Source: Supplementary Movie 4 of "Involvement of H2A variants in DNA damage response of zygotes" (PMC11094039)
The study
The authors made mice lacking one of two histone H2A variants, H2AX or TH2A, irradiated their one-cell embryos (zygotes) with γ-rays in G2 phase of the first cell cycle, and tested what each variant does in the response to DNA damage.

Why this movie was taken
It compares the timing of the first cleavage in wild-type (WT) and TH2A-deleted (TKO; knockout mother, wild-type father) mouse zygotes given 0 or 0.5 Gy. It is transmitted-light live imaging (CytoSMART Lux2) with no fluorescent marker. Zygotes sit in groups in round wells joined by thin lines. Green outlines, 0 Gy: top row WT, second row TKO. Orange outlines, 0.5 Gy: WT is the third row plus the two left wells of the fourth; TKO is the two right wells of the fourth row plus the fifth row. The middle well of the fourth row is empty. The icons at left are software buttons. Images were taken every 15 min from 13 to 20 h post-insemination (HPI); no running clock is visible. Scale bar 200 µm.

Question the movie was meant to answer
When do the zygotes in each group divide, and does the timing differ with radiation dose or with loss of TH2A?

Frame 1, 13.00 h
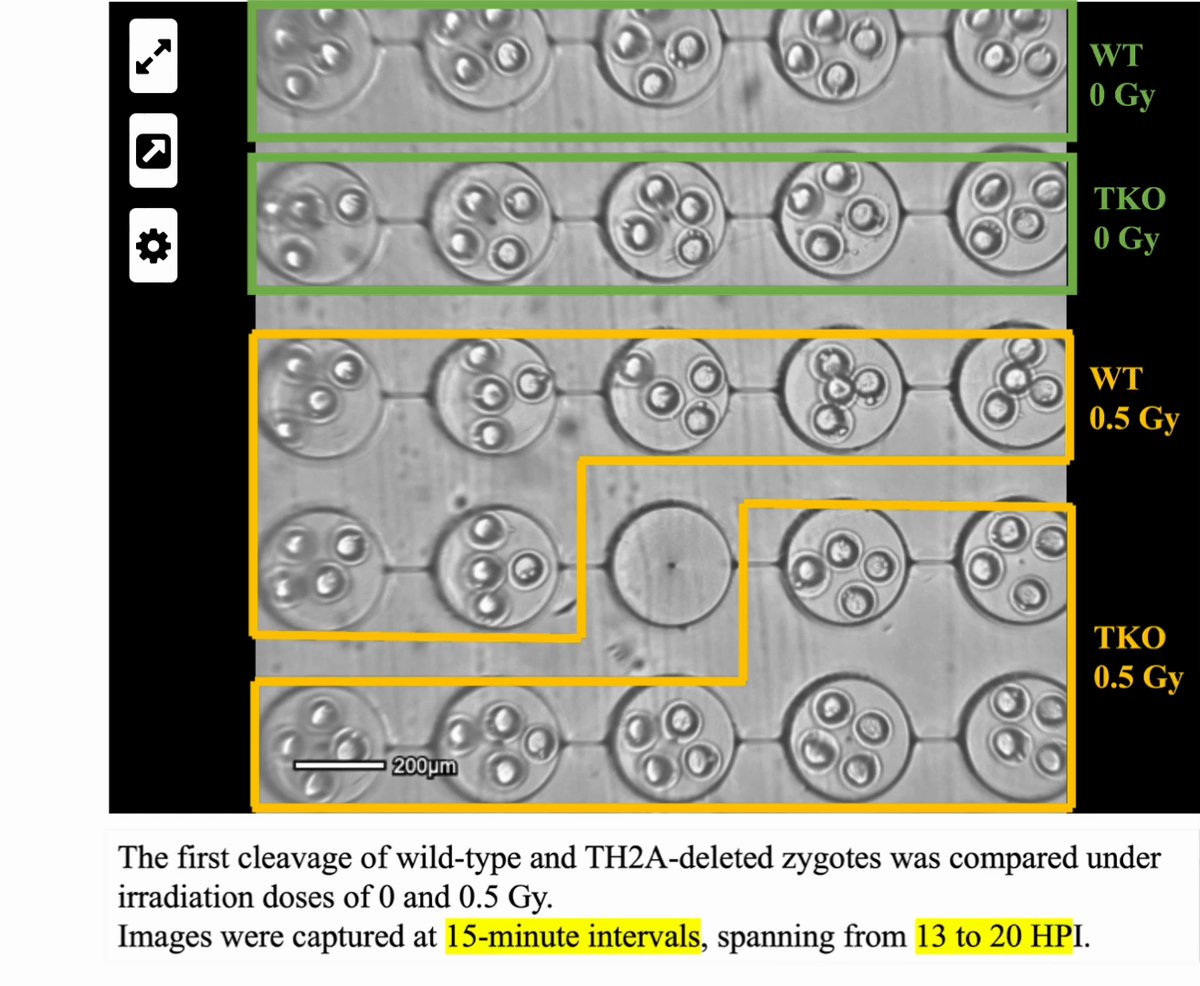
Each embryo is a one-cell mouse zygote, a large cell inside its zona pellucida, whose maternal and paternal genomes normally remain in separate pronuclei until the first mitosis. Entry into that mitosis requires activation of cyclin B–Cdk1. In other cells, DNA breaks activate ATM and ATR, whose checkpoint kinases restrain Cdk1 and hold the cell in G2 while repair proceeds. Transcription is still limited at this stage, so the zygote relies heavily on proteins stored in the egg. TH2A is one such maternal histone, so the TKO zygotes, from knockout mothers, should lack the egg's supply while their H2AX genes remain intact. The experiment asks whether 0.5 Gy given in G2 delays cleavage, and whether that delay needs TH2A; the unirradiated TKO zygotes test whether losing TH2A alters timing by itself.

At 13 h, all four groups appear to be before first cleavage: where the focus is good, each zona encloses a single rounded cell with no furrow or pair of blastomeres. That fits the stated G2 timing, but the pronuclei are not resolved here, so this frame cannot separate G2 from early mitosis. Neither dose nor genotype has produced a visible difference yet, which is expected, because a checkpoint delay would show only once unrestrained zygotes begin dividing.

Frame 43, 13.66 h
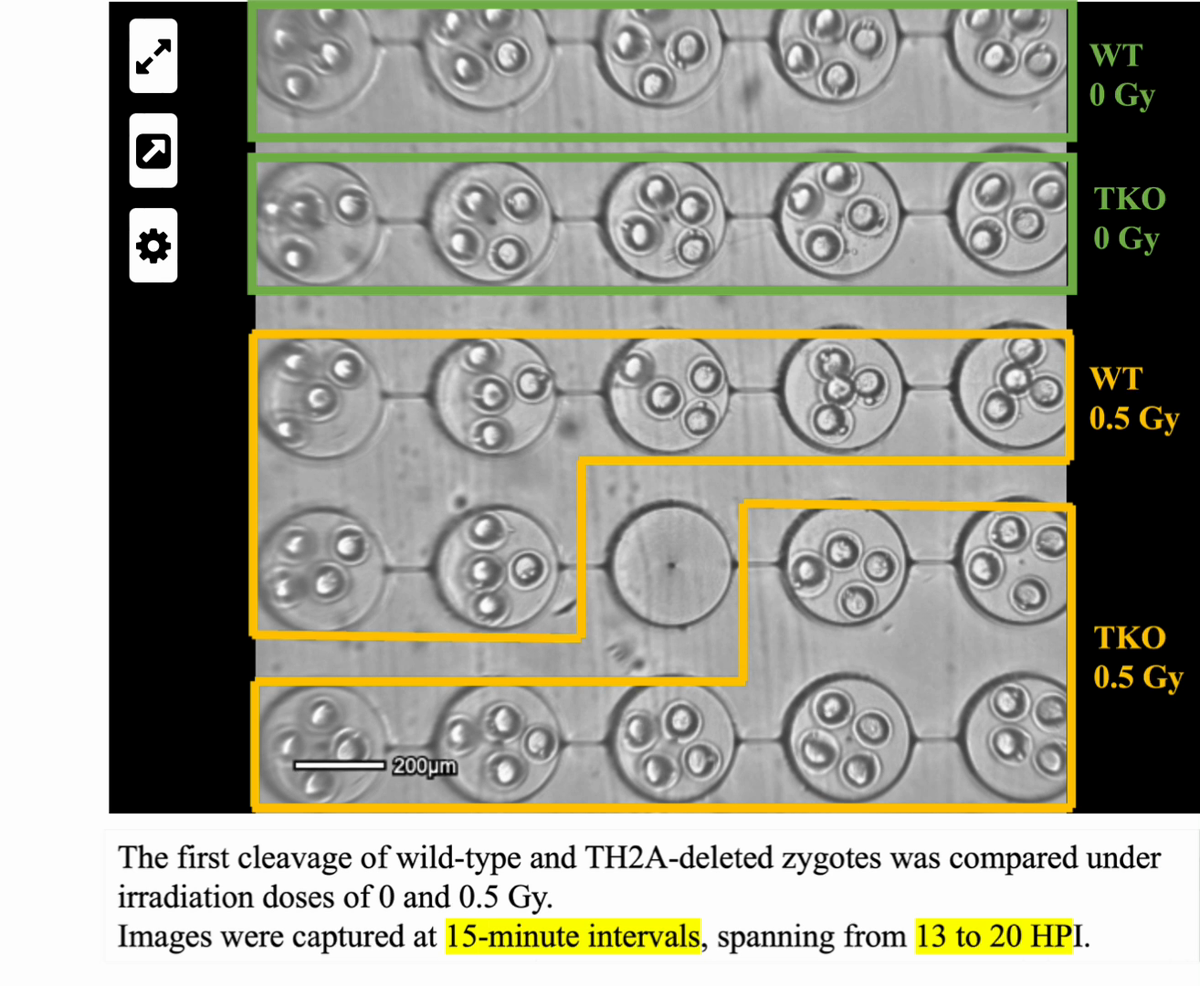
The zygotes remain uncleaved over these 40 minutes in all four groups, so no unirradiated zygote has yet divided to set the reference against which a delay could be measured. Where focus allows, each zona still encloses one cell, with no furrow and no pair of blastomeres.

The outward calm is not complete, though. Several unirradiated zygotes of both genotypes change slightly from one image to the next: the right-hand and upper left cells of the last TKO well, for example, go from streaky and uneven to smoother and fuller. Such smoothing may be the rounding that accompanies entry into mitosis, when Cdk1 is activated and the pronuclei break down, although a small tilt could look similar. Many irradiated zygotes keep an uneven or angular outline, as cells still in G2 might. In other studies the first mitosis of the mouse zygote is long, 90–120 minutes, because the anaphase-promoting complex is activated late (PMC5575289). Cleavage would therefore be a late readout of a decision probably being made now.

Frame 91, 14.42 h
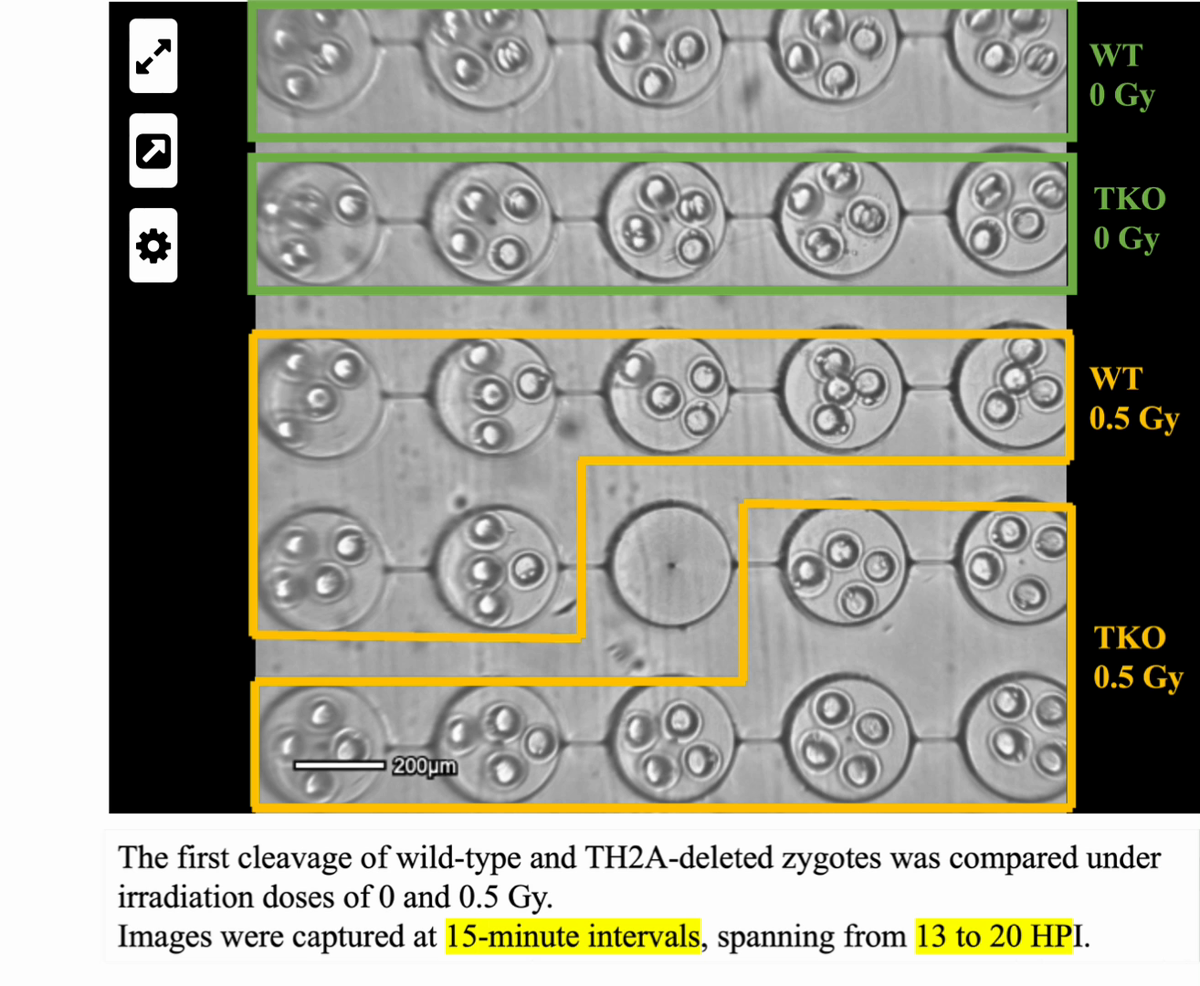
The first unirradiated zygotes are now cleaving, which sets the reference for any radiation delay. Single cells become paired blastomeres inside the zona from about 14.2 h in both genotypes; by 14.4 h about nine TKO zygotes and at least five WT ones are divided. The pairs appear from one image to the next, so furrowing takes no more than roughly 15 minutes, as an actomyosin ring probably pinches the cell between the separated chromosome sets. Given the 90–120 minute first mitosis reported elsewhere (PMC5575289), these zygotes had probably entered it by about 13 h.

No irradiated zygote of either genotype has cleaved, but several are only now changing from an uneven or angular outline to a smooth round one, including the top cell of the second upper WT well, the lower right cell of the third, and the upper right cell of the last bottom-row TKO well. If this rounding marks mitotic entry, Cdk1 is becoming active in them about an hour later than in the unirradiated cells, which would place the hold in G2. The small TKO lead among unirradiated zygotes is not meaningful, because the WT row is cropped and partly out of focus.

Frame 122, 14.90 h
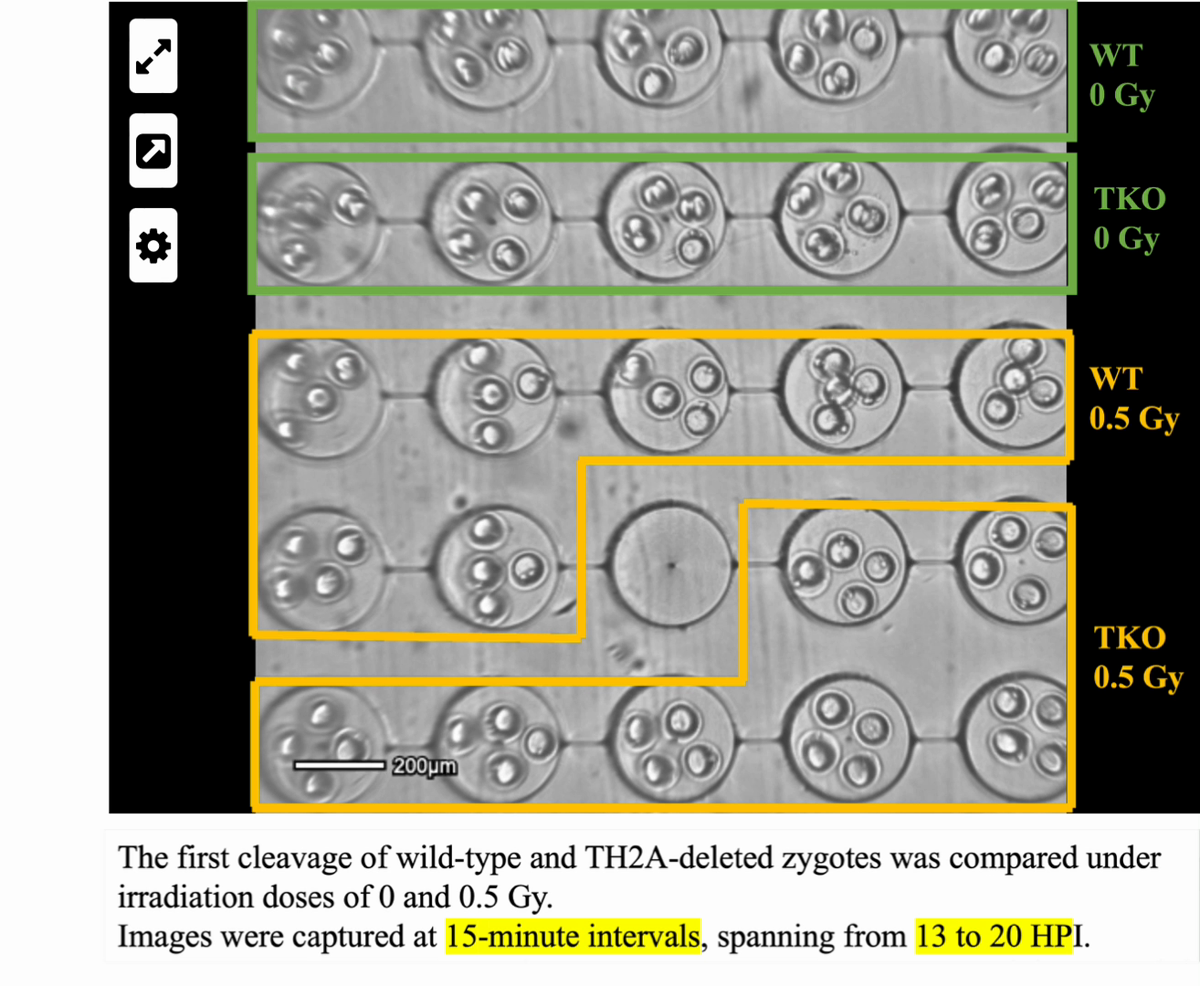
Cleavage spreads through most of the unirradiated zygotes, and the first irradiated WT zygotes now join them. About 15 of 19 scorable WT and 17 of 20 TKO zygotes at 0 Gy are now divided, so the genotypes keep pace without radiation. The spread within each group probably reflects differences in fertilization time and in when each zygote activates Cdk1.

At 0.5 Gy, only in the latest image, the central zygote of the crowded fourth upper WT well splits into two lobes, and the upper right zygote of the first WT well does the same. The blurred upper left zygote of the third WT well probably follows. They trail the earliest unirradiated zygotes by about 45 minutes, so these damaged cells were delayed rather than permanently arrested. No irradiated TKO zygote has clearly divided. Several more of them become smooth and round in this interval, including the lower left cell of the fourth bottom-row well, which may mark their entry into mitosis. With three events, a genotype difference cannot be judged.

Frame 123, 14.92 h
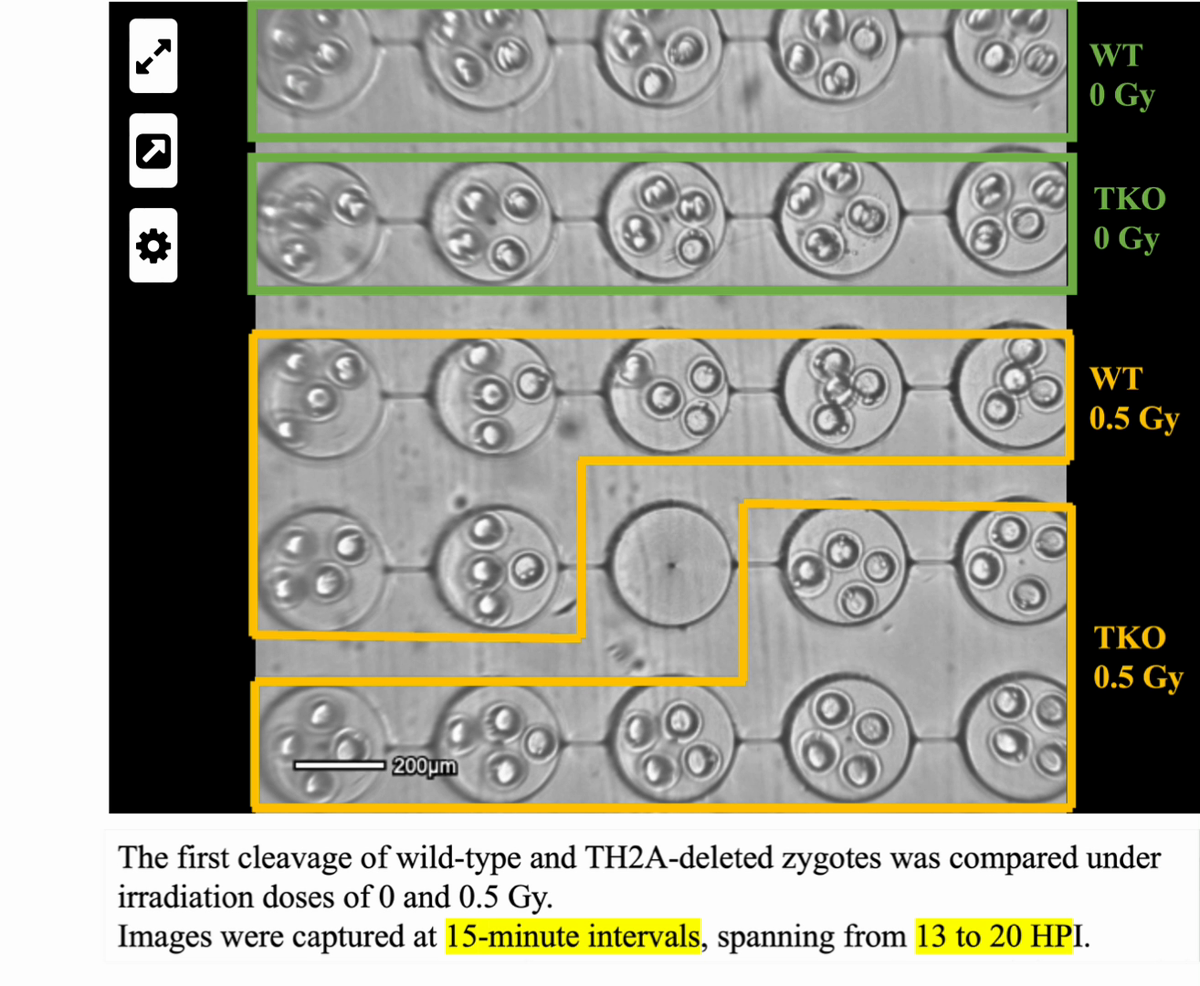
No zygote visibly changed state over this step. It spans only about a minute, well inside the 15-minute imaging interval, so both frames show the same captured image. The stillness therefore says nothing about whether the cell cycle has paused.

The contrast between doses is strong: most unirradiated zygotes are paired blastomeres, while nearly all irradiated zygotes of both genotypes remain single cells. That is consistent with damaged zygotes being held back before cleavage whether or not they inherited maternal TH2A, though completed division alone cannot say whether the hold lies in G2 or within mitosis.

The central WT zygote at 0.5 Gy is pressed among its neighbours, but a wedge-shaped second lobe lies beside the first within its own outline, which overlapping edges would not readily produce. The 45-minute lag for the first irradiated WT zygotes therefore looks real, although it rests on two or three cells.

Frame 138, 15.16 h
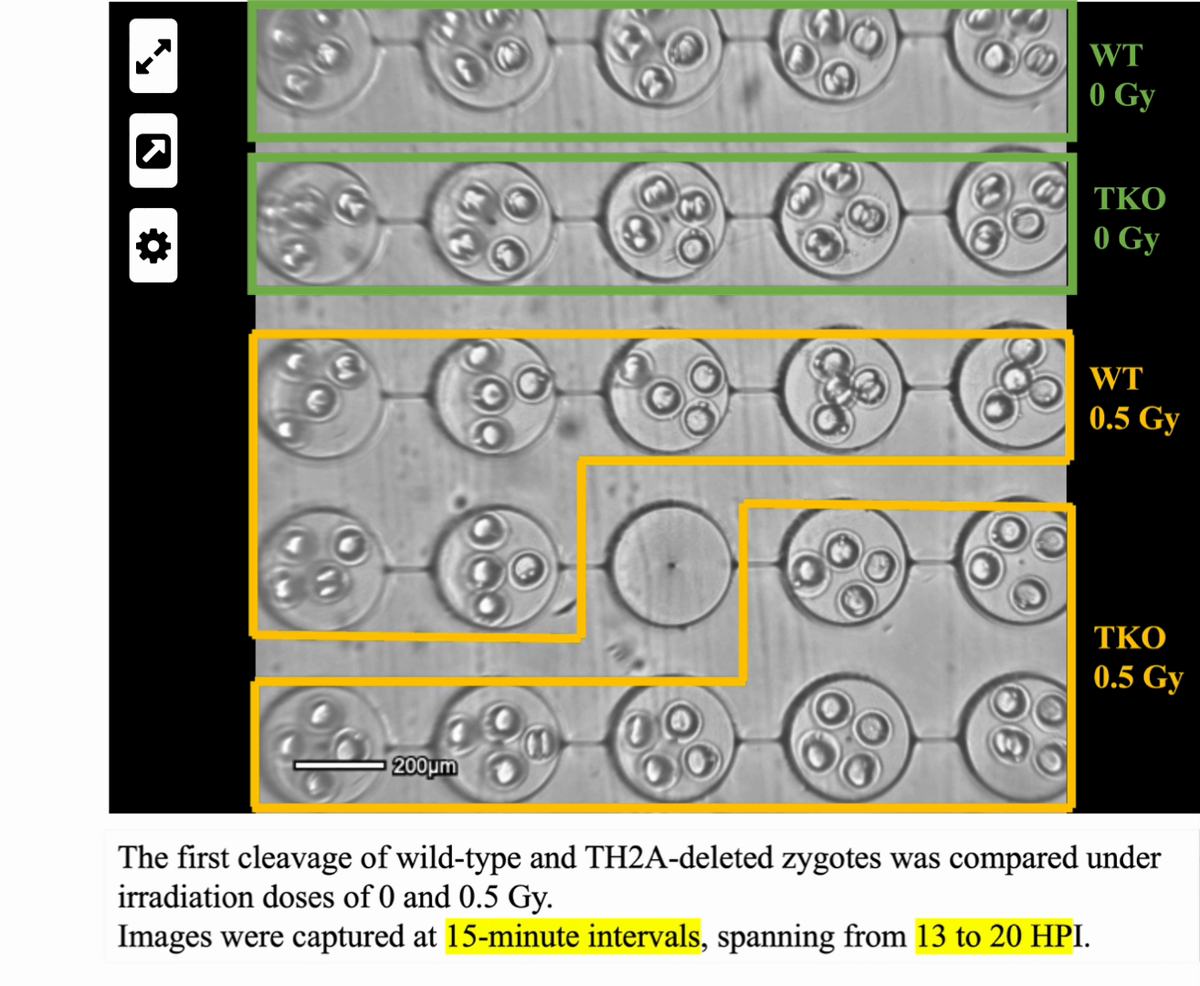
Irradiated zygotes of both genotypes are now completing first cleavage, so the hold on these cells is temporary. In the latest image two more WT zygotes at 0.5 Gy become clear pairs, the right cell of the crowded well and the lower right cell of the first lower WT well. The first clear irradiated TKO pairs also appear: the right cell of the bottom row's second well and the lower left cell of its last well. Two other TKO zygotes, the left cell of the bottom row's middle well and the right cell of the fourth-row left well, have become oval without a furrow, as anaphase chromosome separation might cause. In the latter well, the bottom cell has developed a crease that could be a division seen end-on or an incomplete one. Most other irradiated zygotes remain single, while only about two unirradiated ones newly divide.

The first irradiated TKO pairs trail the first unirradiated ones by about an hour, and the first WT ones did so by about 45 minutes. That difference is one imaging interval and rests on a few cells, so maternal TH2A appears unnecessary for the delay. Probably checkpoint signalling has fallen far enough for Cdk1 to act, through repair or adaptation; completed cleavage does not show that every break was mended.

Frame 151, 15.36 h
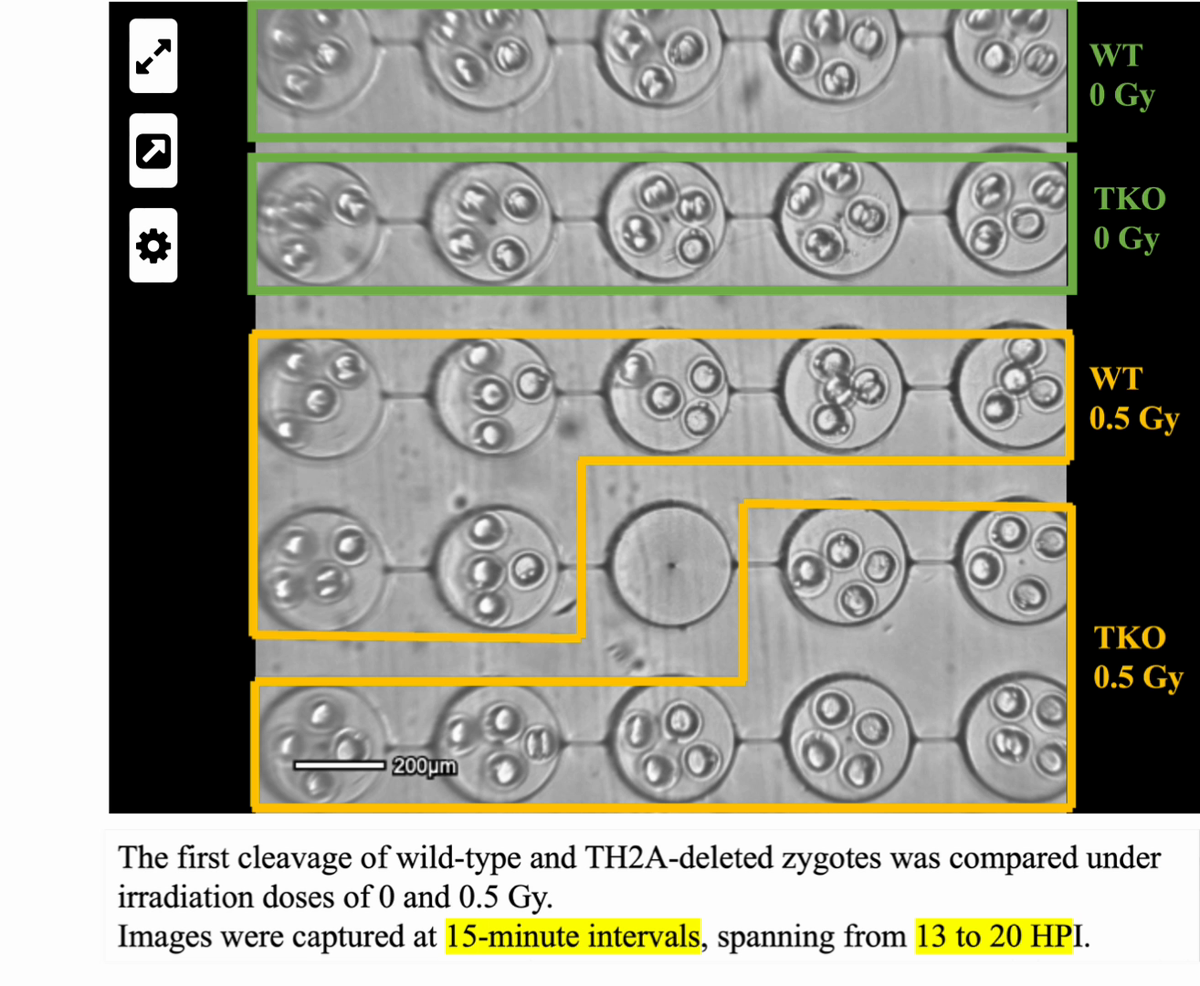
No zygote in any group visibly changes state over these 12 minutes. The interval is shorter than the 15-minute sampling, and the cells look identical throughout, so this is probably one captured image held on screen. It therefore says nothing about whether division has paused, and it does not independently confirm the new irradiated pairs.

The held image does show that the dose groups already overlap. A few unirradiated TKO zygotes are still single rounded cells, while the earliest irradiated zygotes of both genotypes are already paired blastomeres. Radiation thus seems to shift a naturally broad spread of cleavage times rather than impose one fixed waiting period. Zygotes probably differ in how far through G2 they were when irradiated and in how many breaks they received, so checkpoint restraint on Cdk1 would lift at different times. The lag between the first dividers is only a rough measure of the delay; when half of each group has cleaved would be a better one.

